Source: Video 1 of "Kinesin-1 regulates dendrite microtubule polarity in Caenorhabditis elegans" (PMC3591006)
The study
The authors examine how microtubules are oriented in the axon and dendrite of bipolar neurons in living Caenorhabditis elegans, mainly the motor neuron DA9, and compare wild-type worms with motor protein mutants.

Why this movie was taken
It is a wild-type recording of the ventral part of the DA9 axon. The neuron expresses EBP-2::GFP, the worm EB1 protein, which binds transiently to the growing plus-ends of microtubules and so marks dynamic ends as moving spots. L4 worms were anaesthetised with levamisole on agarose pads and imaged with a 63x objective. Single panel; the contrast appears inverted, so GFP signal is dark on a light background. The caption places the cell body to the left; the process extends to the right. The methods give 25 s at 8 frames per second, matching the 200 frames; the caption says it is displayed at 10x speed. No clock is visible and no scale is stated.

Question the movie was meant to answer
Do EBP-2::GFP spots move in the ventral axon of a wild-type DA9 neuron, and if so, in which direction relative to the cell body?

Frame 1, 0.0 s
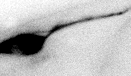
DA9 is a bipolar motor neuron of the worm's ventral tail region. Its dendrite runs anteriorly, while its axon first runs posteriorly along the ventral side, then crosses to the dorsal cord and turns forward to synapse onto muscle. Both processes depend on microtubules as tracks: kinesins generally walk toward plus-ends and dynein toward minus-ends, so microtubule orientation determines where each motor takes its cargo. In axons generally, plus-ends mostly point away from the cell body. EBP-2::GFP binds briefly to the tip of a growing microtubule and then lets go, so a moving spot traces polymerisation rather than a transported particle, and its heading gives that microtubule's polarity.

Here the cell body holds a large EBP-2::GFP pool, probably mostly soluble, whose signal is saturated and would hide any comets within it. It tapers into the proximal axon, which carries a thick patch of signal just beyond its exit and weaker, uneven signal further out, with denser stretches midway and near the far end. Those stretches could be growing plus-ends, but could equally be local swellings or unbound protein in a thicker part of the axon. One frame cannot separate these or give a direction; displacement over the coming seconds can.

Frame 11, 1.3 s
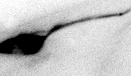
EBP-2::GFP stays concentrated at one site in the distal visible axon, where the process bends, and this spot does not yet travel. It is already compact at the start, strengthens slightly over the first half second and then stays at the bend through 1.3 s. EBP-2 may be loading onto a microtubule end that is just starting to grow or is growing slowly. A pool held at the bend, or a slight focus change, could look the same, so the spot does not yet reveal polarity.

Closer to the cell body, the dense stretch midway along the axon fades and the signal between it and the bend evens out. That would fit EBP-2 releasing from ends that stopped growing, but the unevenness flickers too much to follow any single comet. The thick patch beside the cell body stays in place, which favours a local swelling or protein pool over a moving plus-end.

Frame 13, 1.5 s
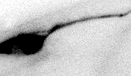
The EBP-2::GFP spot at the bend persists and still shows no travel of its own. It shifts very slightly, but the neighbouring distal axon shifts with it, so this looks like small movement of the worm or tissue rather than microtubule growth. In neurons generally, EB-labelled ends advance at roughly tenths of a micrometre per second, so a growing end would cover well under 0.1 µm in this interval. The lack of independent displacement therefore does not rule out a slow comet, and polarity remains unresolved.

On the cell-body side of the spot, EBP-2 signal becomes weaker over a short length, leaving the spot more separate from a denser stretch behind it. That stretch may contain one or more other plus-ends, with EBP-2 thinning between them, but it has no clear leading edge, and a change this brief could be flicker or focus. The patch beside the cell body stays put, as before.

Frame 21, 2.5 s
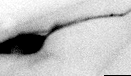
The distal axon flexes sideways while EBP-2::GFP builds up at a second site, on the cell-body side of the bend, and the bend spot weakens. From about 1.3 s the bend swings across by nearly a spot's width, is farthest out of line at 1.8–2.0 s and is still displaced at 2.5 s, probably through a small movement of the worm. The whole axon dims slightly early in this swing, so refocusing is a likely reason for the fading of the bend spot, although EBP-2 leaving a paused or shrinking end would look similar.

This is not one comet running back toward the cell body: both spots are visible together from 2.0 to 2.4 s, and neither crosses the gap. The new spot forms at the distal edge of the earlier dense stretch, becoming compact as the stretch behind it thins. A plus-end may be gathering EBP-2 as it grows outward, but from 1.9 s the spot strengthens almost in place, so local loading, or axon tilting into focus, is equally possible. Polarity remains unresolved, and the patch beside the cell body still does not travel.

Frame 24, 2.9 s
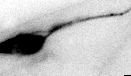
EBP-2::GFP at the bend recovers as the distal axon swings back into line, so the axon now holds two compact spots, and neither is travelling. The bend spot is faint at 2.5 s, varies through 2.6 and 2.8 s, and is distinct again at 2.9 s in the same place along the axon. Its fading and return follow the sideways flex, so a persistent local pool, or a slow or paused end passing out of focus and back, now fits better than EBP-2 leaving an end that stopped growing.

The spot on the cell-body side of the bend stays compact, and the distance between the two hardly changes. A plus-end growing at typical rates would advance less than about 0.1 µm in this time, so slow growth is still possible, but no polarity can be read.

The thick patch near the cell body changes outline from frame to frame without sending a separate spot into the axon, so it still looks like a local EBP-2 pool or swelling.

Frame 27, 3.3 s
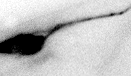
EBP-2::GFP stays concentrated at the same two distal sites, with no clear net travel over about 0.4 s, while the distal axon completes most of its sideways swing back into line. The spot on the cell-body side of the bend remains compact throughout. The bend spot blurs at 3.0 s, during the movement, then firms up by 3.3 s, stretched along the axon. That stretching might be a plus-end starting to extend around the bend, but with the axon still moving, refocusing, a fluctuating pool or a paused end remains as likely.

Midway along the axon, EBP-2 signal gathers into a short, denser stretch from about 3.0 s and is still there at 3.3 s. This could be a plus-end loading EBP-2 as it begins to grow, making it a new candidate comet, but any outward shift is within the flicker. The patch near the cell body again changes its internal density without releasing a separate spot. Microtubule polarity still cannot be read.

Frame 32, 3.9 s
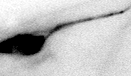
EBP-2::GFP shifts back toward the bend: the spot there becomes strong and compact by about 3.4–3.5 s and stays so through 3.9 s, without advancing along the axon. The slight stretching seen at 3.3 s therefore did not develop into outward growth. The spot on the cell-body side loses its sharp core from about 3.5 s and becomes a weaker streak trailing toward the cell body. EBP-2 may be leaving a slowing plus-end there while loading at the bend, but no signal visibly crosses from one site to the other. Since the two sites showed the opposite balance near 2.5 s, fluctuating local binding or small focus changes remain plausible.

The dense stretch midway along the axon persists, and by 3.9 s thinner signal separates it from the distal streak. It remains a candidate growing end, but its outward edge has not clearly moved beyond the flicker. Polarity is still unresolved.

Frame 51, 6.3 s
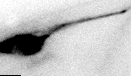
EBP-2::GFP at the bend now makes its first sustained outward shift. From about 4.0 s the spot moves steadily away from the cell body, and by 6.3 s it has covered most of its own length and is elongated along the axon. If the cell body is a few micrometres across, this is very roughly 0.1–0.2 µm/s, within the range of EB comets in other neurons. The site just behind the bend stays put until it fades, so the axon is not sliding as a whole. However, the kink itself moves outward by more than half as much over the same time, so local flexing contributes. Plus-end growth outward is a reasonable reading, and the first hint of plus-end-out polarity, but not proof.

Near the cell body, the densest part of the patch also drifts outward, gradually from about 3.9 s to 6.0 s, while saturated signal pushes into the axon base. Growing ends may be leaving the patch, but because the axon base changes shape at the same time, tissue movement is at least as likely.

Midway, EBP-2 condenses into a spot around 5.0–5.5 s and fades by 6.3 s with little net travel. The streak behind the bend also disappears, perhaps as EBP-2 leaves ends that stopped growing.

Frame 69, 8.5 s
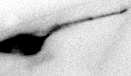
EBP-2::GFP at the bend stretches into a streak that comes to lie around and beyond the kink. Its outer edge creeps only slightly farther from the cell body and then stops, but between about 6.5 and 8.3 s the kink eases back toward the cell body while the streak does not follow. Relative to the axon, EBP-2 has therefore moved outward past the bend, which gives modest support to a plus-end growing distally and then slowing or pausing. The change is no more than about a spot's length and the streak is weakening, so EBP-2 spreading along the axon remains possible.

EBP-2 also gathers again on a mid-axon site. The spot re-forms from about 7.4 s, close to where the earlier one faded, and sharpens by 8.5 s with little net travel. Microtubule ends may repeatedly start or resume growth there, though a local EBP-2-binding pool is also possible.

Beside the cell body, the outer density seen at 6.3 s dissolves by about 7.0 s rather than continuing outward, which weakens the suggestion that ends were leaving the patch. By 8.5 s a dense patch lies closer to the cell body, but it appears abruptly as the axon starts to shift sideways and the axon base changes shape, so tissue movement or refocusing is likelier than inward growth.

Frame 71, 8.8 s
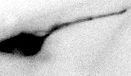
The axon jerks slightly, and EBP-2::GFP becomes denser in the proximal axon just beyond the thick patch as it does so. Between 8.5 and 8.8 s the axon shifts a little sideways, and both the mid-axon spot and the bend streak move back toward the cell body by a similar small amount. One or more plus-ends loading EBP-2 as they grow out of the patch could also thicken the proximal signal. However, the density strengthens within two frames without a spot being seen to travel there, and the cell body's edge and a faint strand beside the axon base change at the same moment. Tissue movement or refocusing is therefore the likelier cause.

The mid-axon spot softens at 8.7 s and is sharp again at 8.8 s, so that dip is flicker or refocusing rather than EBP-2 release. The small inward shift is shared by separate sites and is far too abrupt for polymerisation, so it is not evidence of inward growth. Polarity remains unread.

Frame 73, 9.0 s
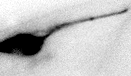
The axon recoils from the jerk at 8.8 s, carrying EBP-2::GFP in the mid-axon and at the bend away from the cell body together, mostly between 8.9 and 9.0 s. Both sites had moved inward a moment earlier, and the axon's sideways position also starts to return, while the edge of the cell body hardly moves. The shared outward step is therefore largely a return of the axon with the tissue, not two plus-ends growing at once. It would count as plus-end-out growth only if the spots now keep advancing independently. The mid-axon spot softens at 8.9 s and is compact again at 9.0 s, which is within its usual flicker.

Near the cell body, the proximal patch loses density at its base, leaving its darkest part slightly farther out, and the signal leading toward the mid-axon becomes fainter. The dense stretch seen at 8.8 s did not develop into a travelling comet but faded as the axon moved back, which supports refocusing or tissue movement. Polarity remains unresolved.

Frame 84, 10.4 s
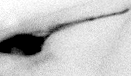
EBP-2::GFP at the bend extends slightly farther from the cell body, mostly after about 9.8 s, while the mid-axon spot holds its position. Because the two sites no longer move together, this is somewhat better evidence for a plus-end growing outward than the shared step at 9.0 s. The advance is still tiny, however, and the bend signal weakens into a thin streak, so local flexing of the axon or a focus change remains possible.

The mid-axon spot does not keep advancing, which supports tissue movement as the cause of its earlier step. By 10.4 s it is drawn out toward the cell body without its centre travelling that way, so EBP-2 is probably spreading or loading along a persistent site rather than tracking an inward-growing end.

The proximal patch loses its compact core, briefly regains density at 10.2 s, then becomes diffuse, releasing no comet. The unsaturated area at the cell body's edge enlarges, probably through refocusing or bleaching. Polarity remains unproven.

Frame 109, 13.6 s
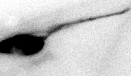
EBP-2::GFP stays concentrated at persistent axonal sites, and no comet visibly leaves them. The mid-axon spot is compact to about 11.4 s, softens by 13.1 s and is still in the same place at 13.6 s. At typical growth rates an end would move several tenths of a micrometre or more in 3 s, so this spot is unlikely to be one steadily growing plus-end. Repeated short growth attempts or a local EBP-2 pool fits better. A weaker density appears on its cell-body side at 13.6 s, perhaps an end loading EBP-2, but without a track.

At the bend, EBP-2 is strongest on the inner side by 13.6 s and weaker beyond, so the outward extension at 10.4 s did not continue as a comet. No spot is seen moving inward either.

The proximal patch condenses around 10.9–11.4 s, then spreads without releasing a comet. The cell body's axon-side edge rounds out from about 12 s, probably through slight tissue movement or refocusing. Polarity remains unresolved.

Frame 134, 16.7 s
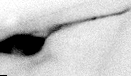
EBP-2::GFP in the mid-axon disperses and then concentrates again slightly farther from the cell body. The old spot softens into a streak by about 14.1–15.1 s. Between about 15.3 and 15.7 s its signal falls as a new compact spot rises about one spot-length farther out, and this strengthens in place through 16.7 s. Neither the bend nor a second, weaker spot shifts outward with it, so sliding of the axon is an unlikely explanation. A plus-end may have made a short run distally and then paused, which would fit plus-end-out polarity. However, the change takes only about half a second and ends in a complete stop, so a neighbouring end loading EBP-2 as the first loses it is equally possible.

The second spot appears between the mid-axon site and the bend at about 14.3 s, is clearest near 15.2 s and fades by about 16.5 s without clear net travel. It may be another plus-end that stalls, or a local pool.

At the bend, EBP-2 thins into a weaker, more even signal with no comet seen leaving, probably through unbinding or a focus change. The proximal patch becomes denser by 16.7 s without sending out a spot, while the cell body's axon-side edge straightens, suggesting slight local movement or refocusing. Polarity is still unproven.

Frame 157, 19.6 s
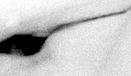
EBP-2::GFP leaves the mid-axon site without a comet emerging. The compact spot stays put to about 18.5 s, weakening from 18.1 s, and has merged into a nearly even signal by 19.6 s. Having held its place for more than 2 s, it looks more like a paused end, or a local pool, losing EBP-2 than a plus-end in steady growth. The suggestion at 16.7 s that an end had grown outward to this point therefore gains no support.

The bend first eases toward the cell body until about 17.9 s, while the mid-axon spot does not move, so the distal axon can flex on its own. From about 18.5 s it swings outward again and ends slightly beyond its earlier position. The axon's kink shifts along with the EBP-2 signal, and the axon base also extends outward, so flexing or stretching of the axon, or refocusing, is likelier than microtubule growth. This movement could also have blurred the last of the mid-axon spot.

The proximal patch's densest part moves back and forth, then thins by 19.6 s without releasing a spot. Polarity remains unresolved.

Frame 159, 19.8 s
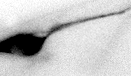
EBP-2::GFP becomes patchy again along the axon, but no growing end can be followed. By 19.8 s a short dense stretch stands out between the former mid-axon site and the bend, where the signal was more even at 19.6 s. This is the place where a weaker spot sat at about 14.3–16.4 s, so it may be a site where EBP-2 repeatedly loads. If the density closer to the cell body had travelled there, it would probably have moved far faster than EB comets do in other neurons. Local loading onto an end, or flicker, is therefore likelier. It is a candidate plus-end only if it now advances steadily.

The proximal patch regains density close to the cell body without releasing a spot, which again fits a fluctuating local pool. The bend and, slightly, the axon base ease back toward the cell body, partly undoing their recent outward shift. This supports tissue movement or refocusing over microtubule growth as the cause of that shift. Polarity remains unresolved.

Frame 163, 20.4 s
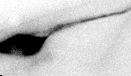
The short EBP-2::GFP stretch between the former mid-axon site and the bend now behaves more like a growing plus-end. From 19.8 to 20.4 s it stays compact and edges away from the cell body in small steps, by roughly half its own length. If the cell body is a few micrometres across, this is very roughly a few tenths of a micrometre in about half a second, at the fast end of what EB comets do in other neurons. That would fit a microtubule polymerising outward, plus-end-out. However, the bend ahead also recoils outward by nearly half as much after easing inward at 19.8 s, and the axon base extends slightly, so axon movement accounts for part of the shift. Continued advance without the bend would be stronger evidence.

Closer to the cell body, EBP-2 gathers into a second dense stretch by 20.4 s, separated from the proximal patch by weaker signal. It may be another end loading EBP-2, but it has no track yet. The patch's core lies slightly farther out, within its usual fluctuation.

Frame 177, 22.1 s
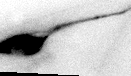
The candidate plus-end from 20.4 s slows and fades without reaching the bend. Its EBP-2::GFP spot inches only slightly farther from the cell body by about 21.3 s, then holds its place while it weakens, and is almost gone by 22.1 s. The bend eases back toward the cell body by about 21.6 s, but the spot keeps the ground it gained, so axon movement alone does not explain the shift. This gives modest support to a short burst of outward, plus-end-out growth that then paused and lost EBP-2. The total advance is still less than one spot-length, so redistribution of EBP-2 along the axon remains possible.

EBP-2 then gathers at a site closer to the cell body, visible by 21.5 s and a compact, strong spot at 22.1 s. Weak signal remains at the old site as it forms, so this looks like loading onto a different end rather than one end growing inward. The second dense stretch noted at 20.4 s fades over the same period, but no spot can be followed from it to the new site, and the new spot has barely moved since 21.5 s.

The proximal patch also condenses without releasing a comet. A faint strand beside the axon base sharpens too, so refocusing may contribute. Polarity is not proven.

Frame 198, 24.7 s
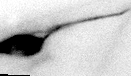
EBP-2::GFP fades from the mid-axon site without producing a comet. The compact spot holds its place through 23.0 s, weakens by 23.4 s and remains a short streak at 24.7 s. A plus-end in steady growth should have moved measurably since 21.5 s, so this was probably a paused end or local pool losing EBP-2, although refocusing could dim it too.

The bend eases slightly toward the cell body, while the saturated tip of the cell body draws back to expose a narrow axon neck. Because both ends of the visible axon change, slight tissue movement or refocusing is likelier than inward microtubule growth. The proximal patch loosens and condenses again without releasing a spot.

As the recording ends, EBP-2 has repeatedly gathered and dispersed along the axon. The few short outward shifts lean toward plus-end-out polarity, as expected for axons, and no inward run was followed, but I could not trace a sustained comet that proves it.

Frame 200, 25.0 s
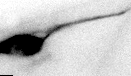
EBP-2::GFP does not make a clear move along the axon in the last 0.3 s. The mid-axon streak weakens, perhaps as EBP-2 unbinds, and in the final frame its strongest part, like that of the bend streak, lies slightly farther from the cell body. The axon's outline and the neck at the cell body stay put, and a change in one frame is within the usual flicker, so this is not evidence of growing plus-ends. The proximal patch becomes more diffuse without sending out a spot.

The recording thus ends without a long, sustained run in either direction. Outward growth remains the favoured reading. It rests on two slow, short outward shifts, at the bend and in the stretch behind it, and on what is known of axons generally, while the flexing of the axon limits how far those shifts can be trusted.

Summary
DA9's axon relies on microtubules as polarised tracks for motor-driven transport. EBP-2::GFP binds growing plus-ends, so a travelling spot would report both polymerisation and polarity. Throughout, the cell body holds a large saturated EBP-2 pool, and a dense patch in the proximal axon fluctuates without visibly releasing a comet.

Farther out, EBP-2 repeatedly concentrates and disperses. Two compact distal spots coexist from about 2.0 to 3.3 s, while the distal axon flexes sideways and back, and the balance between them changes by 3.9 s. The bend signal moves outward steadily from about 4.0 to 7 s, stretches past the kink, then stalls. A mid-axon spot forms around 5.0–5.5 s, returns from 7.4 s and persists near the same place to 13.6 s. Another takes over one spot-length farther out at about 15.5 s and disperses by 19.6 s, while a weaker spot sits nearer the bend at about 14.3–16.4 s. A short stretch appears at that weaker site at 19.8 s, edges outward to about 21.3 s and fades, and a new spot strengthens closer to the cell body by 22.1 s. This fits brief growth and pausing, but fluctuating pools, refocusing and flexing of the axon (1.3–3.5, 8.5–9.0 and 16.7–19.8 s) also contribute.

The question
This movie answers the question only partly. EBP-2::GFP spots clearly appear and fade, as comparing 3.3, 9.0 and 19.6 s shows, and the slow shifts that can be followed go outward. The best candidates are the bend signal at about 4.0–7 s and the short stretch at 19.8–21.3 s. Each covers no more than about one spot-length. The bend's kink moves outward with the first over part of its course, but later eases back while EBP-2 stays beyond it, and the second keeps its gain when the bend retreats. I found no sustained inward run, and the one clear shared inward jerk, at 8.5–8.8 s, is axon movement. This leans toward outward movement, meaning plus-end-out microtubules, as in axons generally. No long run is seen. In the same study's recording of a kinesin-1 mutant (unc-116) DA9 axon, by contrast, spots run away from the cell body for several seconds over several spot-lengths. The handover between the two mid-axon sites near 15.5 s could be a short outward run or loading onto a second end.

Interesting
1. EBP-2 returns to nearly the same mid-axon region (5.5, 9.0, 13.6 s), and to a second site nearer the bend (15.2 and 19.8 s). These could be sites where microtubules repeatedly start, pause or resume growth, or small swellings. The recurrence is fairly certain, its cause is not. A stable microtubule marker and a cytosolic fluorophore imaged together with EBP-2 would separate these.

2. The proximal patch persists but its density keeps redistributing, including a gradual outward drift to about 6.0 s while the axon base changes shape. Many overlapping, short-lived plus-ends, or soluble EBP-2 in a wider axon base, could do this. Persistence is clear; microtubule activity there is a guess. Photobleaching the patch, or comparing EBP-2 with a cytosolic marker and with an EBP-2 mutant that cannot bind microtubules, would test it.

3. The two distal sites reverse in relative strength (about 2.5 versus 3.9 s) without visible transfer. Neighbouring ends might compete for limited EBP-2, but the bend spot fades and recovers as the distal axon swings out of line and back, so refocusing is the likelier cause. Confidence in competition is low. Fast volumetric imaging could test whether anticorrelation persists without axon movement, and changing EBP-2 dosage could test competition.

